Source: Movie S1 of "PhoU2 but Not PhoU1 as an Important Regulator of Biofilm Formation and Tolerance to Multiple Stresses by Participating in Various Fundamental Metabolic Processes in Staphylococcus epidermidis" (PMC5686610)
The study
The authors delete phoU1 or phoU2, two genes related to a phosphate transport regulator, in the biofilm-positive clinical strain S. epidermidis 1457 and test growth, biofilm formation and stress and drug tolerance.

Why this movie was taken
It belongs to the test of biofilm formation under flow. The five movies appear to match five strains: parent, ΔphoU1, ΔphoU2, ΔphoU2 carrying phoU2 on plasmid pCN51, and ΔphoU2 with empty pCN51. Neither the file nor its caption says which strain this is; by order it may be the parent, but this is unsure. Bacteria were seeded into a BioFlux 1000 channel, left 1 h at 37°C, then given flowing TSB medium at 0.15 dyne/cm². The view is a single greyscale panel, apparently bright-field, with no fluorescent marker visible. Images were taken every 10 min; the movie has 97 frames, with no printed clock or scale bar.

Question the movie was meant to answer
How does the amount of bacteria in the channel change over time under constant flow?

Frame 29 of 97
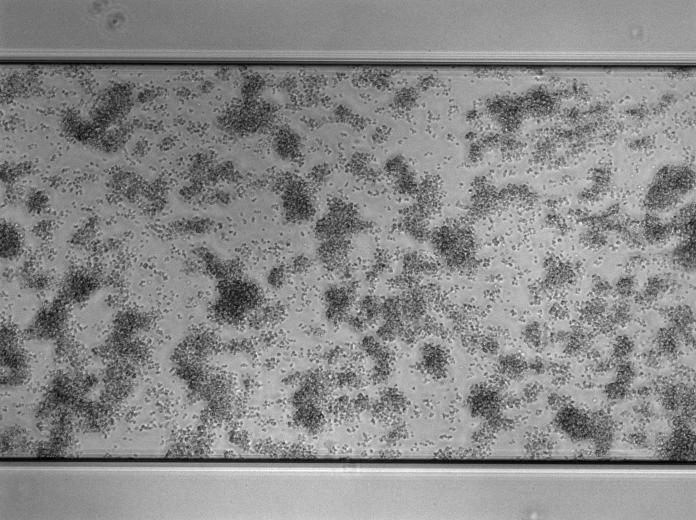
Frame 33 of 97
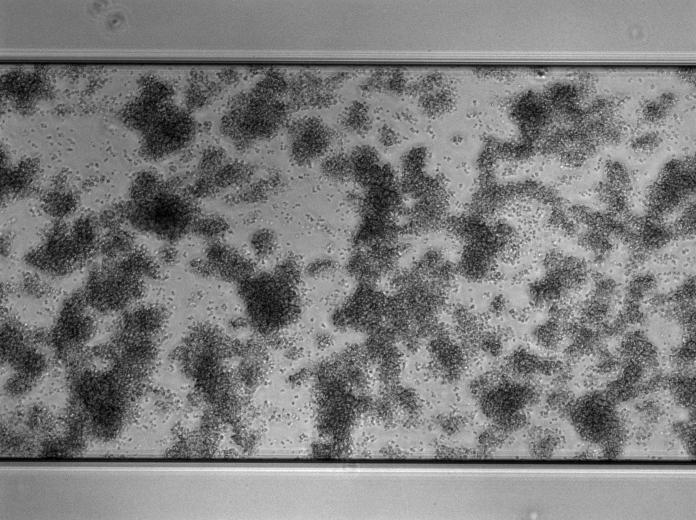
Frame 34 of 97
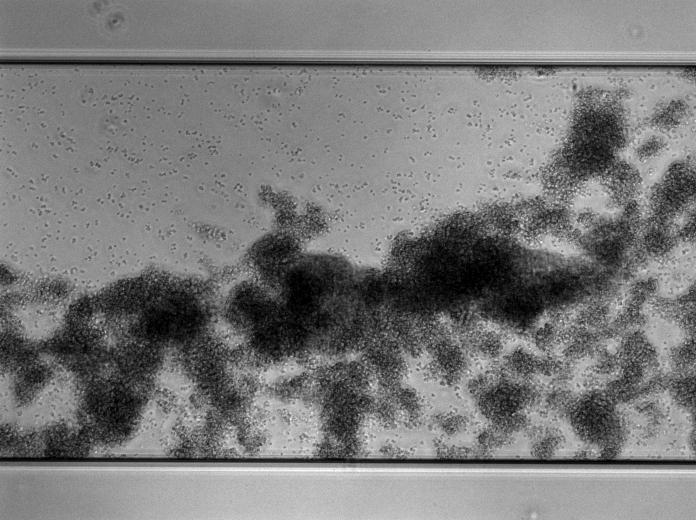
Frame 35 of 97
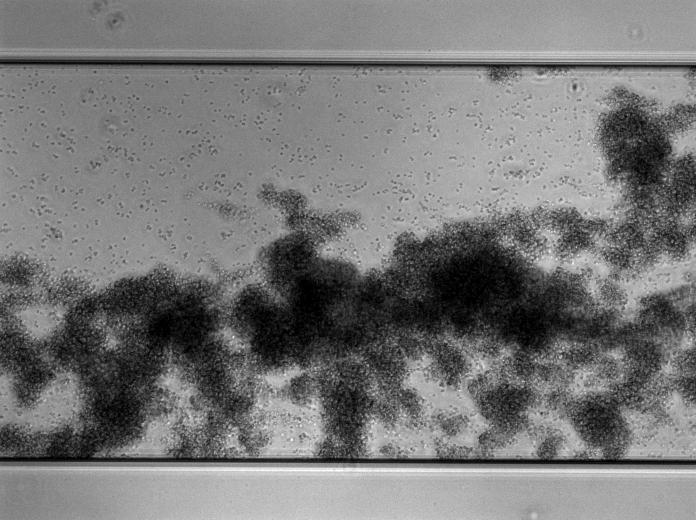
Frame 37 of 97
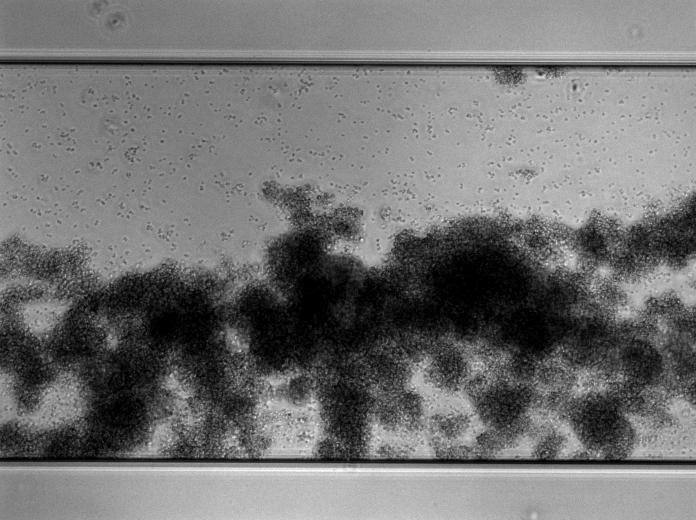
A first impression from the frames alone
Biofilm is stripped from one side and left as a mid-channel ridge. Seen: within one 10 min interval the microcolonies of the upper half go, and a dense ridge lies along the flow axis, while many lower-wall patches stay recognisable. Simple downstream shear should carry clumps along the channel, not pile them sideways. Inference: a linked sheet peeled and rolled up toward mid-channel, or a clump or bubble swept one side. A peeling front would mean microcolonies were already mechanically coupled by about 5.5 h, although they looked like separate islands.

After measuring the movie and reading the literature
Half a biofilm shifts sideways into a ridge
In one ten-minute interval of one movie, bacterial clumps on one side of a flow channel tear away, leaving single cells in place on the surface, and most of their mass seems to end up among clumps still stuck on the other side.

What could not be tested comes first. Images are 10 min apart, so the event itself was not filmed, and no clump could be followed into the ridge: in the upper left and middle 0 of 23 clumps stayed and only 2 of 23 had an above-control match elsewhere. Cause and mechanism are therefore inference, from one event.

The observation stands. Between frames 33 and 34 most of the upper half loses its clumps and a dense ridge lies along mid-channel. The walls do not move. Upper optical density falls from 0.333 to 0.185 while the lower doubles from 0.378 to 0.744. On the lower right 14 of 18 clumps stay in place, but on the lower left only 4 of 16, so the disturbed zone is wider than the first reader said.

Two measurements narrow the cause. After correcting for brightness drift, total signal rises 1.31-fold across the event, against about 1.17 in earlier intervals and 1.25 just before. Three clear arrivals of upstream clumps, one here and two in movie 2, each raise it at least 1.7-fold. Most of the ridge is thus probably local, with modest import possible. Second, single cells remain: in gaps 70 of 143 are re-found in place (49%, chance 5%; 57-61% in quiet intervals), and the floor under former clumps carries as many cells as the gaps, 42% of them at positions occupied in frame 10 (chance 12%). Clumps evidently broke off above their bottom layer. A bubble is unlikely.

I favour piecemeal detachment, drift downstream and toward the other wall, and snagging on anchored clumps (about 45%). The reader's linked sheet is possible (about 20%), but its one test gave no support: clumps touch no more than a random texture of equal cover. The premise that shear cannot pile clumps sideways is too strong, since anchored clumps are obstacles.

Movie 2 strips one side in stages at frames 31-34, with a large upstream import; movies 3-5 do not, but lack dense early cover. So 2 of 5 movies strip, and 1 of 5 with near-conserved mass. No strain claim follows.

The source paper's flow text, Fig. 6 and supplement do not describe it. The nearest paper opened, on S. aureus, reports loss of floor cells and then detaching towers. New here is only that clumps left while floor cells stayed, and mass apparently moved across. Rolling migration was described in 2005 in a paper I could not open.

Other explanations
Probabilities are exclusive and sum to 100 with the 45% above.
1. Linked sheet peels and rolls as one body: 20%. For: 22 of 23 upper left/middle clumps without a usable match and a lane cleared within one interval; later masses twist as cohesive ropes (frames 53-54). Against: connectivity in frame 33 is not above a random texture of equal cover (largest piece 0.35, null 0.55, range 0.30-0.88); no front or curled edge caught; movie 2 cleared in pieces; the upper right detached later.
2. Large floc rolls through and sweeps the lane, perhaps leaving: 15%. For: such masses pass later. Against: basal cells kept. Not testable at 10 min sampling.
3. Ridge arrives whole from upstream while the upper half washes out: 13%. For: arrivals occur (main frame 43; movie 2 frames 26, 34). Against: 3 of 3 such arrivals raise OD at least 1.7x, this event 1.31x.
4. Air-bubble meniscus: 3%. Expected to strip or move single cells; 49% were re-found in place, near the quiet-interval rate, though slightly below it.
5. Active dispersal (exodus) as sole cause: 3%. It should free floor cells; here clumps go and floor cells stay.
6. Stage, focus or splice artefact: 1%.

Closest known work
Nearest opened: PMC6637047 (passages read), S. aureus in microchannels: exodus of cells from the floor, then dark towers that may block the channel or detach and go downstream. Same: sudden early loss, later blockage and downstream loss. Differs, and left as new: here clumps leave while floor cells stay, and mass is apparently moved across the channel rather than lost.
PMC12844980 (passages read): S. aureus, BioFlux, TSB, exodus at 5.5 h at 100 s-1 then regrowth. Same device, similar time; surface coverage only.
PMC1082509 (Rupp 2005, not in open collection; title seen): rolling migration of viscoelastic S. aureus biofilm. Perhaps the closest mechanism; unread, so novelty is not secure.
PMC4538384 (abstract only): flocs snag on pillars and are sheared within a second.
PMC8388712 (opened): nothing matching.

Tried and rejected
- Template vectors of upper clumps 33→34: mirrored and other-movie controls matched as well (median NCC 0.77 against 0.75); discarded.
- Rotation-tolerant texture matching: worked for lower clumps, not upper ones.
- Connectivity jump at frames 31-33 (0.25→0.79): no more than random textures give, and the wall shadow inflates the span.
- Uncorrected OD ratios: too noisy (0.95-1.84) until corrected outside the channel.
- First single-cell test covered gaps only and included uncleared floor; repeated inside the cleared zone and beneath former clumps.
- Fig. 6 curve against the movie: no match.

